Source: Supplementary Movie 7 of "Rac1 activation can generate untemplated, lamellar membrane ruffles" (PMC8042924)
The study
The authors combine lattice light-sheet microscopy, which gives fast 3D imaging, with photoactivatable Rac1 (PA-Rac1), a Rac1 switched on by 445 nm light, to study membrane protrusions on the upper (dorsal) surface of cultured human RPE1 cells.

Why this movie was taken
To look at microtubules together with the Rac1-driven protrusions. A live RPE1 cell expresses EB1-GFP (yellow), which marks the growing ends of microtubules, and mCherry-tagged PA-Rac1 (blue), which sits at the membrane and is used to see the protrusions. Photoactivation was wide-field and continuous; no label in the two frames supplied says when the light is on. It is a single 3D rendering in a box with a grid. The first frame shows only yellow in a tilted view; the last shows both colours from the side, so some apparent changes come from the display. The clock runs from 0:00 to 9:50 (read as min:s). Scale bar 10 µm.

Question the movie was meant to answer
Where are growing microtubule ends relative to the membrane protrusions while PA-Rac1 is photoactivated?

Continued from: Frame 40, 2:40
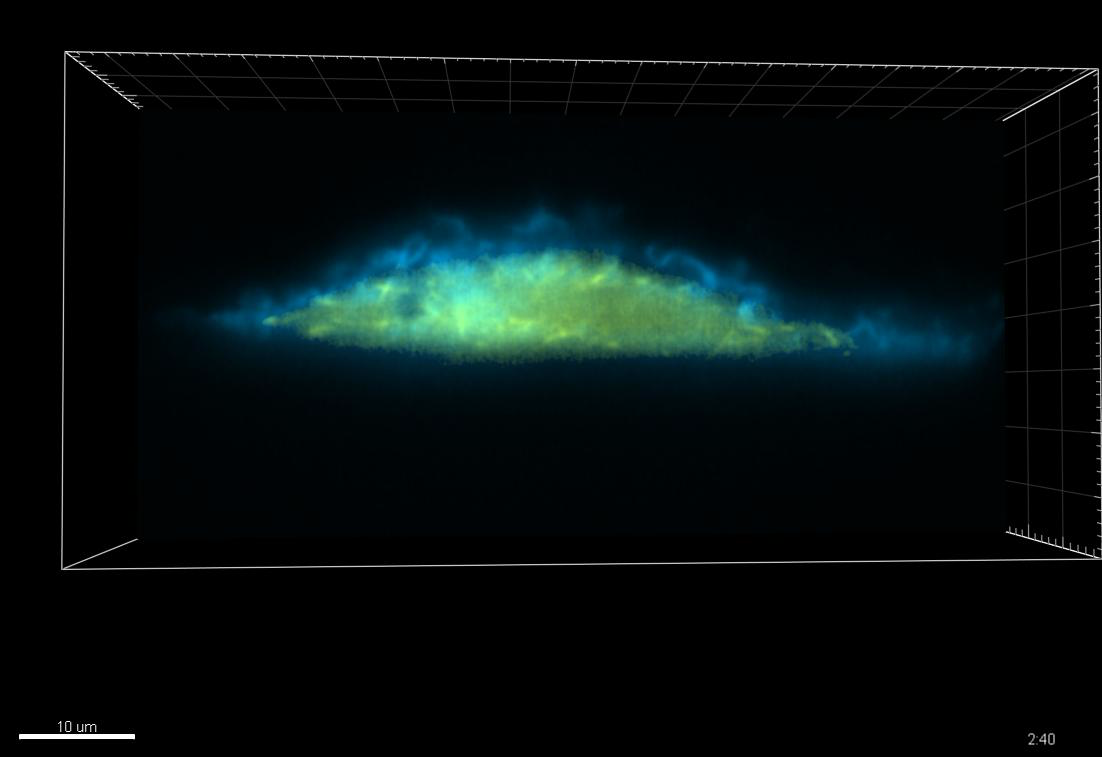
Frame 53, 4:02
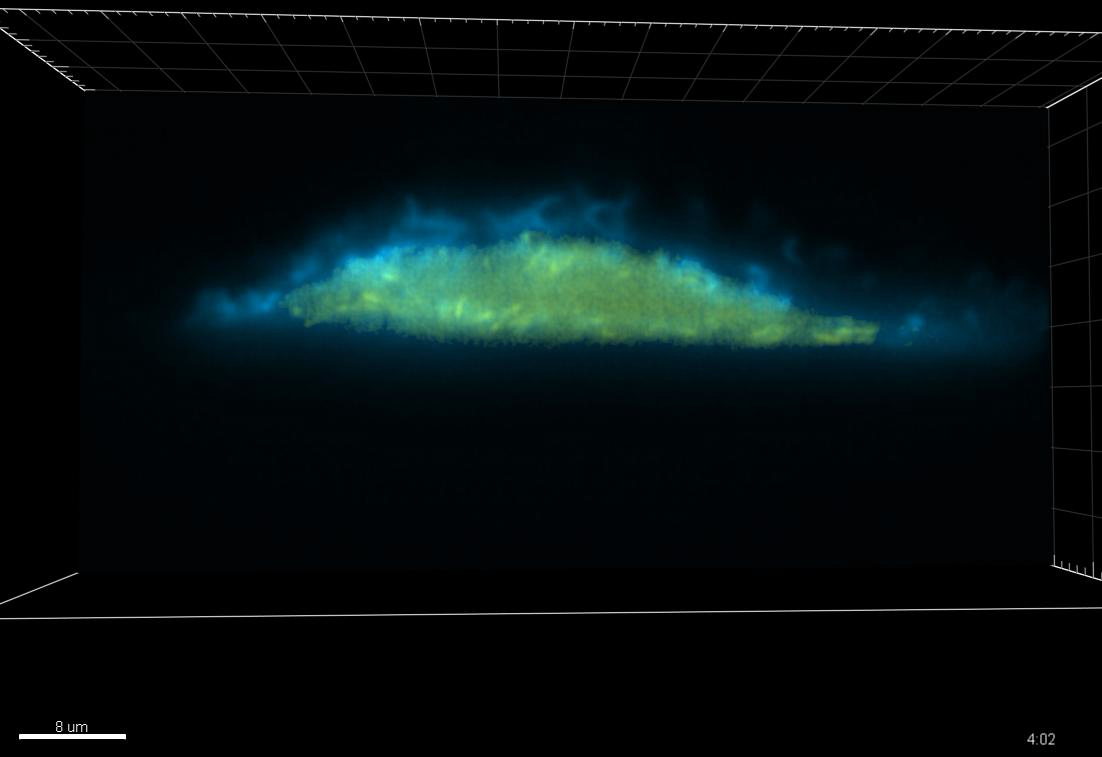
The cell's growing microtubule ends probe the thin flank sheet and then largely disappear from its outer part, while the dorsal ruffles keep reshaping above them. Low in the sheet, EB1 first extends outward as a narrow point that meets a small, bright PA-Rac1 knob between 2:55 and 3:17. Isolated spots then reach roughly 4–5 µm beyond the main EB1 signal, and by 4:02 only faint specks remain around the knob, although PA-Rac1 membrane persists. This supports a permeable limit: a few ends grow past it, then probably pause or shrink and lose EB1, or leave the displayed depth. EB1 overlapping the knob shows that ends reach membrane low in the sheet, though overlap does not prove contact.

Over the cell body, comets are replaced repeatedly, yet the PA-Rac1 fringe still rises a few micrometres above them without clear EB1. One arch-shaped fold over a dark gap fills in and flattens by about 3:32, while other folds bend and become more forked with little net gain in height, so ruffling continues without visible microtubule tips inside. Dense actin could exclude them, but actin is unlabelled.

The centrosomal focus and rounded pocket vanished with a change of depth before the clock advanced, so the pocket's fate is unknown.

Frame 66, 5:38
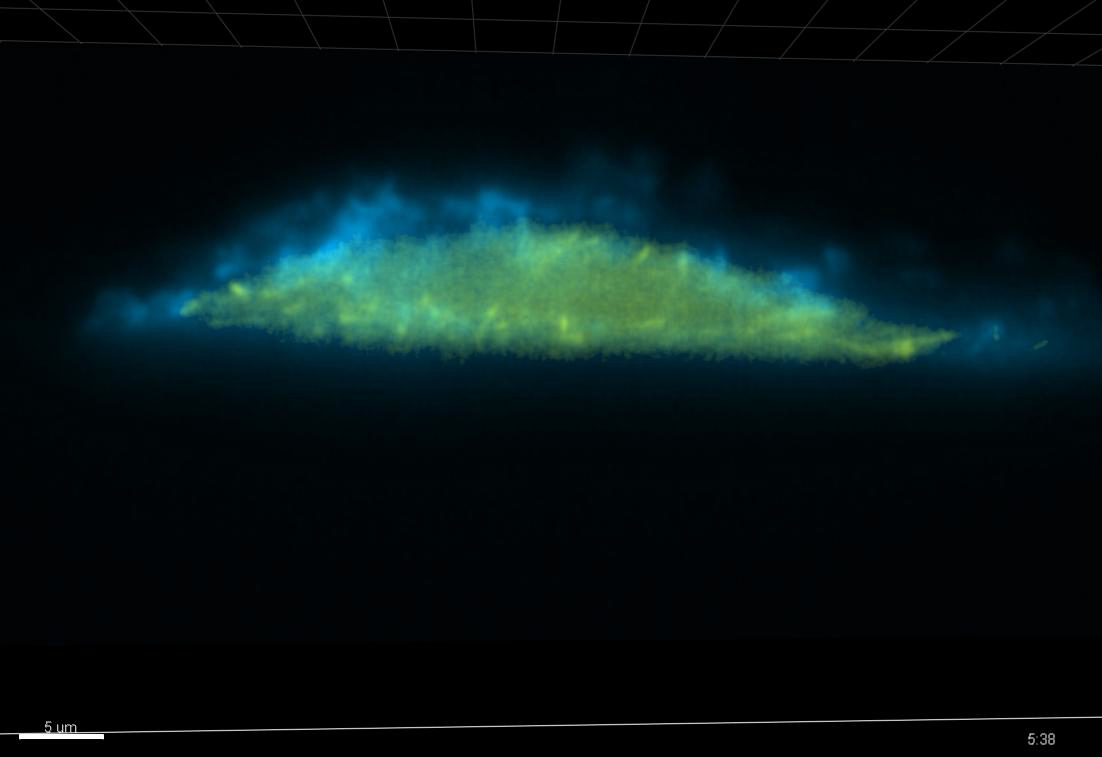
The cell's growing microtubule ends return to the outer flank sheet after a brief absence. The faint EB1 specks left there at 4:02 are gone by 4:31. A single spot lies ahead of the main signal again at 4:53, EB1 forms a narrow point at 5:01–5:08, and isolated spots lie ahead of it by 5:16–5:23. By 5:31–5:38 a short streak lies roughly 5 µm beyond the main EB1 signal, still low within PA-Rac1-marked membrane. This repeats the earlier excursion, as expected if a few dynamic microtubules probe the sheet, then pause or shrink and are succeeded by others. On the opposite flank, EB1 also tapers to a point that reaches the base of the membrane fringe.

Above the cell body, the forked PA-Rac1 folds lose their sharp shape, while a neighbouring group merges into a broader oblique ridge without clear net growth. On the flank with the thin sheet, a small curved fold gathers into a rounded knob standing above the EB1. The outer parts of all these folds still lack visible comets. Actin remodelling probably reshapes them without microtubule tips having to enter. The cell's apparent enlargement is magnification, not spreading.

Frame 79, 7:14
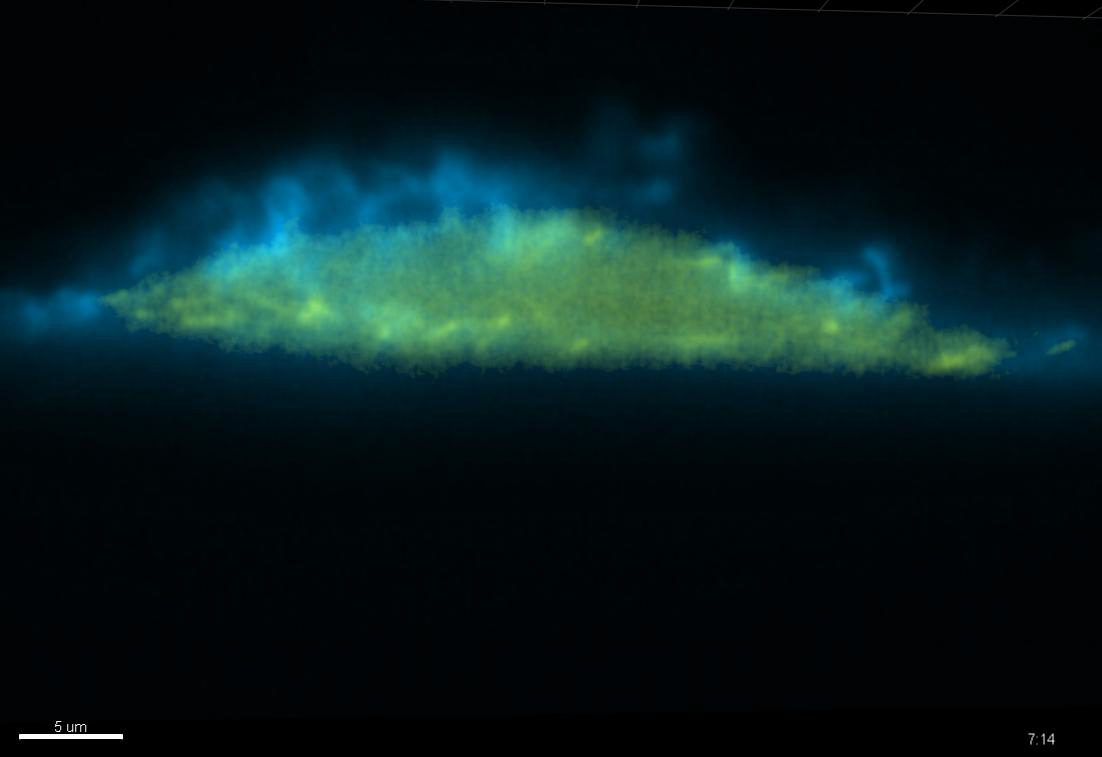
The cell draws up a narrow dorsal ruffle on the flank with the thin sheet, and no growing microtubule end is seen inside it. The rounded PA-Rac1 knob already standing there at 5:38 brightens and lengthens into a narrow upright fold by about 6:15. It is roughly 3 µm tall by 6:59, and by 7:14 its tip hooks inward, toward the cell body. From about 6:37 a second, short blade also pushes outward from the fold's foot. EB1 stays beneath both, so the ruffle probably rises by actin assembly without needing visible microtubule tips, though faint ones could be missed.

Below it, growing ends leave the outer sheet by 6:00, reappear around 6:22, and trail several micrometres outward by 6:45; a separate streak remains at 7:14. This third excursion supports repeated probing rather than steady advance. The opposite flank's EB1 point also extends and shortens repeatedly.

Over the cell body, the oblique ridge reshapes into rounded, loop-like folds without clear net growth. They could be cup-shaped ruffles, but no closure or uptake is seen.

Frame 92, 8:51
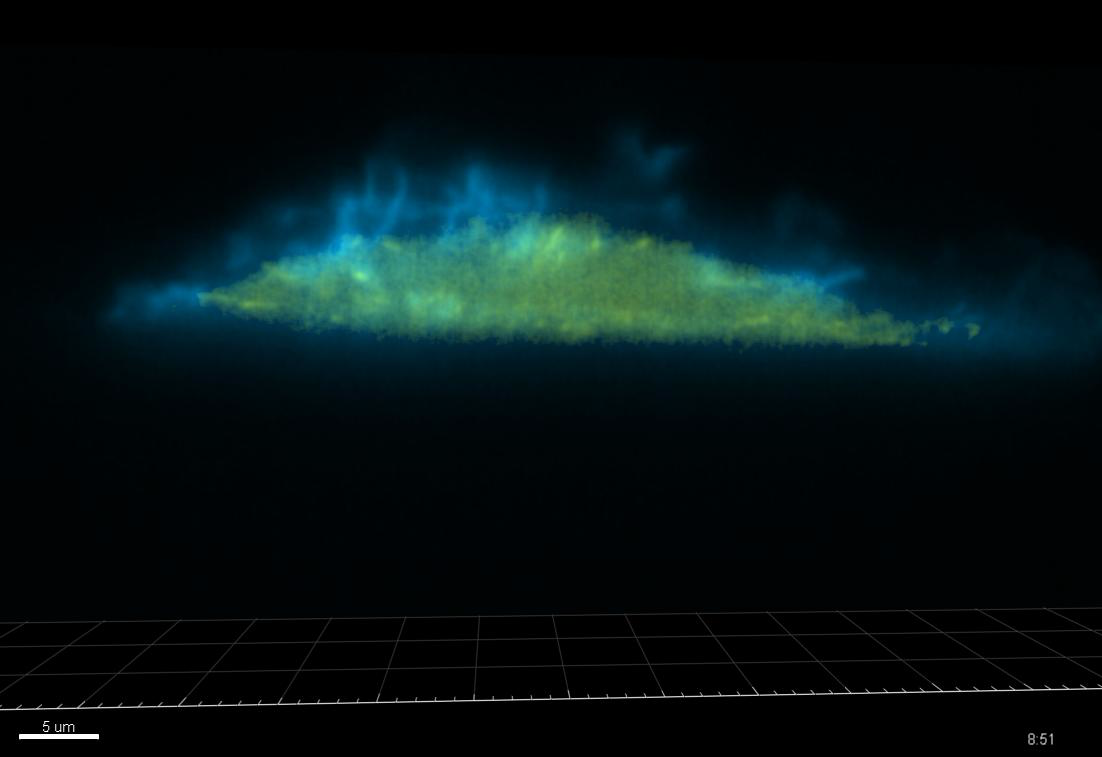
The cell folds its flank ruffle inward onto its own surface while growing microtubule ends keep probing the sheet below. The hooked PA-Rac1 fold bends toward the cell body and meets a neighbouring low mound by 7:37–7:44, framing a PA-Rac1-poor space roughly 1 µm across, and then flattens against the surface by about 8:06. Macrophage ruffles often form macropinosomes by such collisions with nearby membrane (PMC8355319). The gap here could therefore be trapped fluid, but sealing and uptake are not shown. Meanwhile the separate blade at the fold's foot lengthens outward to about 2 µm and persists to 8:51. Neither the fold nor the blade shows EB1 inside, so both reshape without visible microtubule entry.

Beneath them, EB1 spots recur in the outer sheet, forming a broken row that reaches roughly 3–4 µm beyond the main signal at 8:51, probably several short-lived excursions. On the opposite flank, a bright, curved EB1 streak reaches the fringe's base around 7:59, then narrows to a point, so growth there stays local.

Over the cell body, the rounded folds sharpen into a thin loop by 8:21 that looks open-topped by 8:51, although the changing tilt may contribute. That fits a cup-shaped ruffle but gives no sign of sealing or uptake. The cell looks smaller only because of reduced magnification.

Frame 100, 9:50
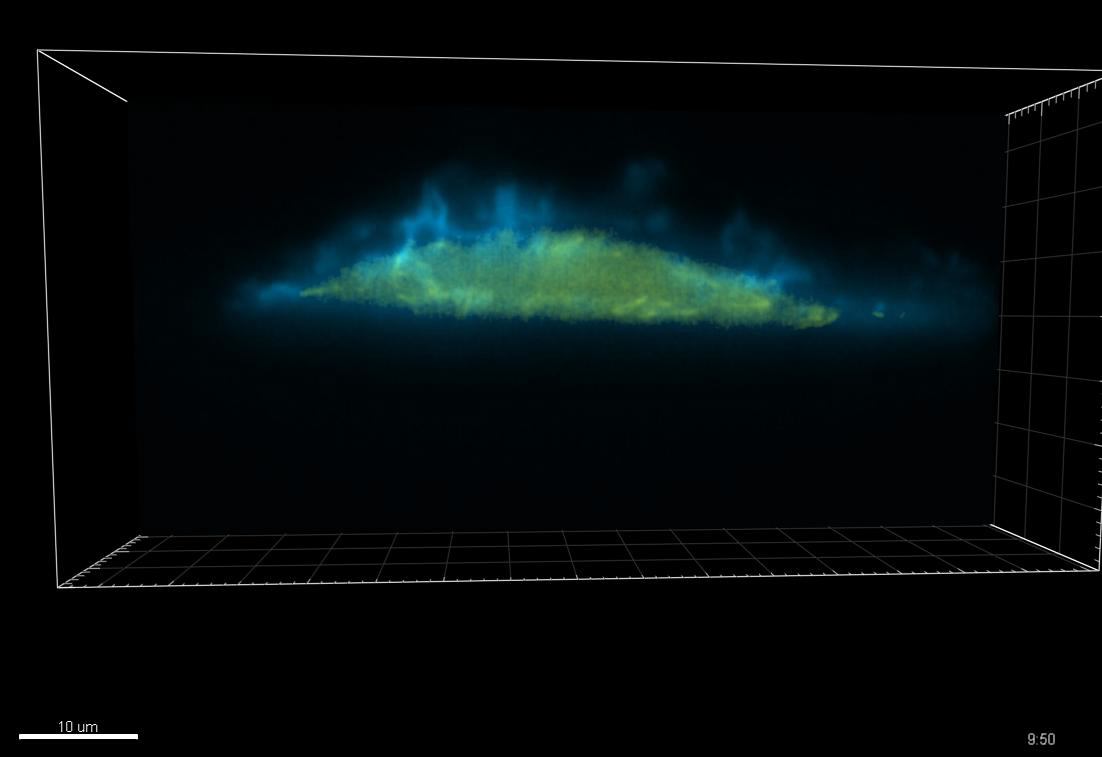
The cell ends the recording with growing microtubule ends still probing beneath and beside its ruffles, without visibly filling them. On the flank opposite the thin sheet, an EB1 spot breaks ahead into the membrane fringe at 9:13. It is gone by 9:20, leaving a blunt EB1 edge that narrows to a point again by 9:50. In the thin sheet, EB1 spots fade almost completely by 9:43, then lie about 3–5 µm beyond the main signal at 9:50. Both edges thus fit short-lived excursions rather than steady advance.

The outward PA-Rac1 blade left at the foot of the collapsed flank fold loses its distinct tip by 9:50, probably by retracting or flattening, while a forked fold nearby brightens. Over the cell body, the open loop draws together into an arch over a small dark gap; sealing and uptake remain unproven. EB1 brightens at this fold's base around 9:20–9:28 but is not seen in its shaft, and projection prevents claiming contact.

Microtubule entry therefore does not appear necessary for ruffle remodelling, although faint ends could be missed and, without a light-off period here, Rac1's causal role cannot be tested.

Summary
This RPE1 cell runs two dynamic systems on different timescales. Its microtubules radiate from a focus, probably the centrosome beside the nucleus (0:00). EB1, which binds freshly grown plus ends, is replaced through most of the array within tens of seconds while the overall layout persists (0:00–2:41). PA-Rac1, shown from 0:54, marks membrane folds that change more slowly. One blade-like fold kept its place from 0:54 to 2:41. A flank ruffle grew from a knob present by 5:38, stood upright by 6:15, hooked inward by 7:14, met a neighbouring mound by 7:44 and flattened by about 8:06, while a separate blade extended outward from its foot. Folds over the cell body merged, formed a loop by 8:21 and drew into an arch by 9:50. Active Rac1 probably builds such folds through WAVE- and Arp2/3-driven actin assembly, though actin is unlabelled. Growing ends mostly stopped at the folds' bases. In the thin flank sheet, EB1 spots repeatedly appeared beyond the main signal and vanished or thinned out, as around 3:32, 5:38, 6:45, 8:51 and 9:50. The large shape changes around 2:40 were changes of displayed depth.

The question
Growing microtubule ends lie mainly beneath the dorsal protrusions and up to their bases, and are not clearly seen in their shafts or tips. The movie answers this partly. The best evidence is the section views at 2:41 and 2:40, supported by the side views at 5:38, 7:14 and 9:50. The exclusion is not a fixed boundary in the lamella: EB1 enters the thin flank sheet low down, and a spot broke into the opposite fringe at 9:13. Overlap over the cell body prevents judging contact, and dim ends in thin folds could be missed or fall below what the rendering shows. In another movie of this study, the dorsal surface of RPE1 cells carries filopodia with the laser off and ruffles with it on, which supports PA-Rac1 as the driver of the ruffles. This movie has no light-off comparison, so it cannot show whether activation changed the microtubule arrangement.

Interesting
First, growing ends repeatedly probe the outer flank sheet without lasting advance, and the comets there run mostly toward the rim. In U2-OS cells, permanently active Rac1 instead fills lamellipodia with microtubules running along the edge (PMC3404095). Minutes of PA-Rac1 activity may be too short or too weak for that, or actin flow or local catastrophe may limit the ends. I am fairly sure of the recurrence, but not the cause. Tracking EB1 with labelled tubulin and actin, then inhibiting Arp2/3, would test this.

Second, two folds look like possible steps toward macropinocytosis: the flank ruffle that curled inward around a gap at 7:37–7:44, and the loop over the cell body, open-topped by 8:51, that narrowed into an arch. In macrophages most macropinosomes form when ruffles collide with nearby membrane (PMC8355319), but persistent PA-Rac1 activation stalls cups before they close (PMC8203412). Confidence is low, because no sealing was seen and the EB1-poor pocket at 2:40 was not followed. Fluorescent dextran in the medium, with light-on and light-off periods, would reveal uptake.

Third, folds behave differently under the same wide-field light: one blade persists for nearly two minutes while a flank ruffle rises, curls and collapses within about two and a half minutes beside an outgrowing blade. Local actin supply, adhesion or membrane tension may set fold lifetime. I am moderately sure of the difference, since few folds were followed and the first blade left the displayed depth at 2:41. Imaging actin and a Rac1-effector reporter across light-on and light-off periods would separate local activity from mechanics.

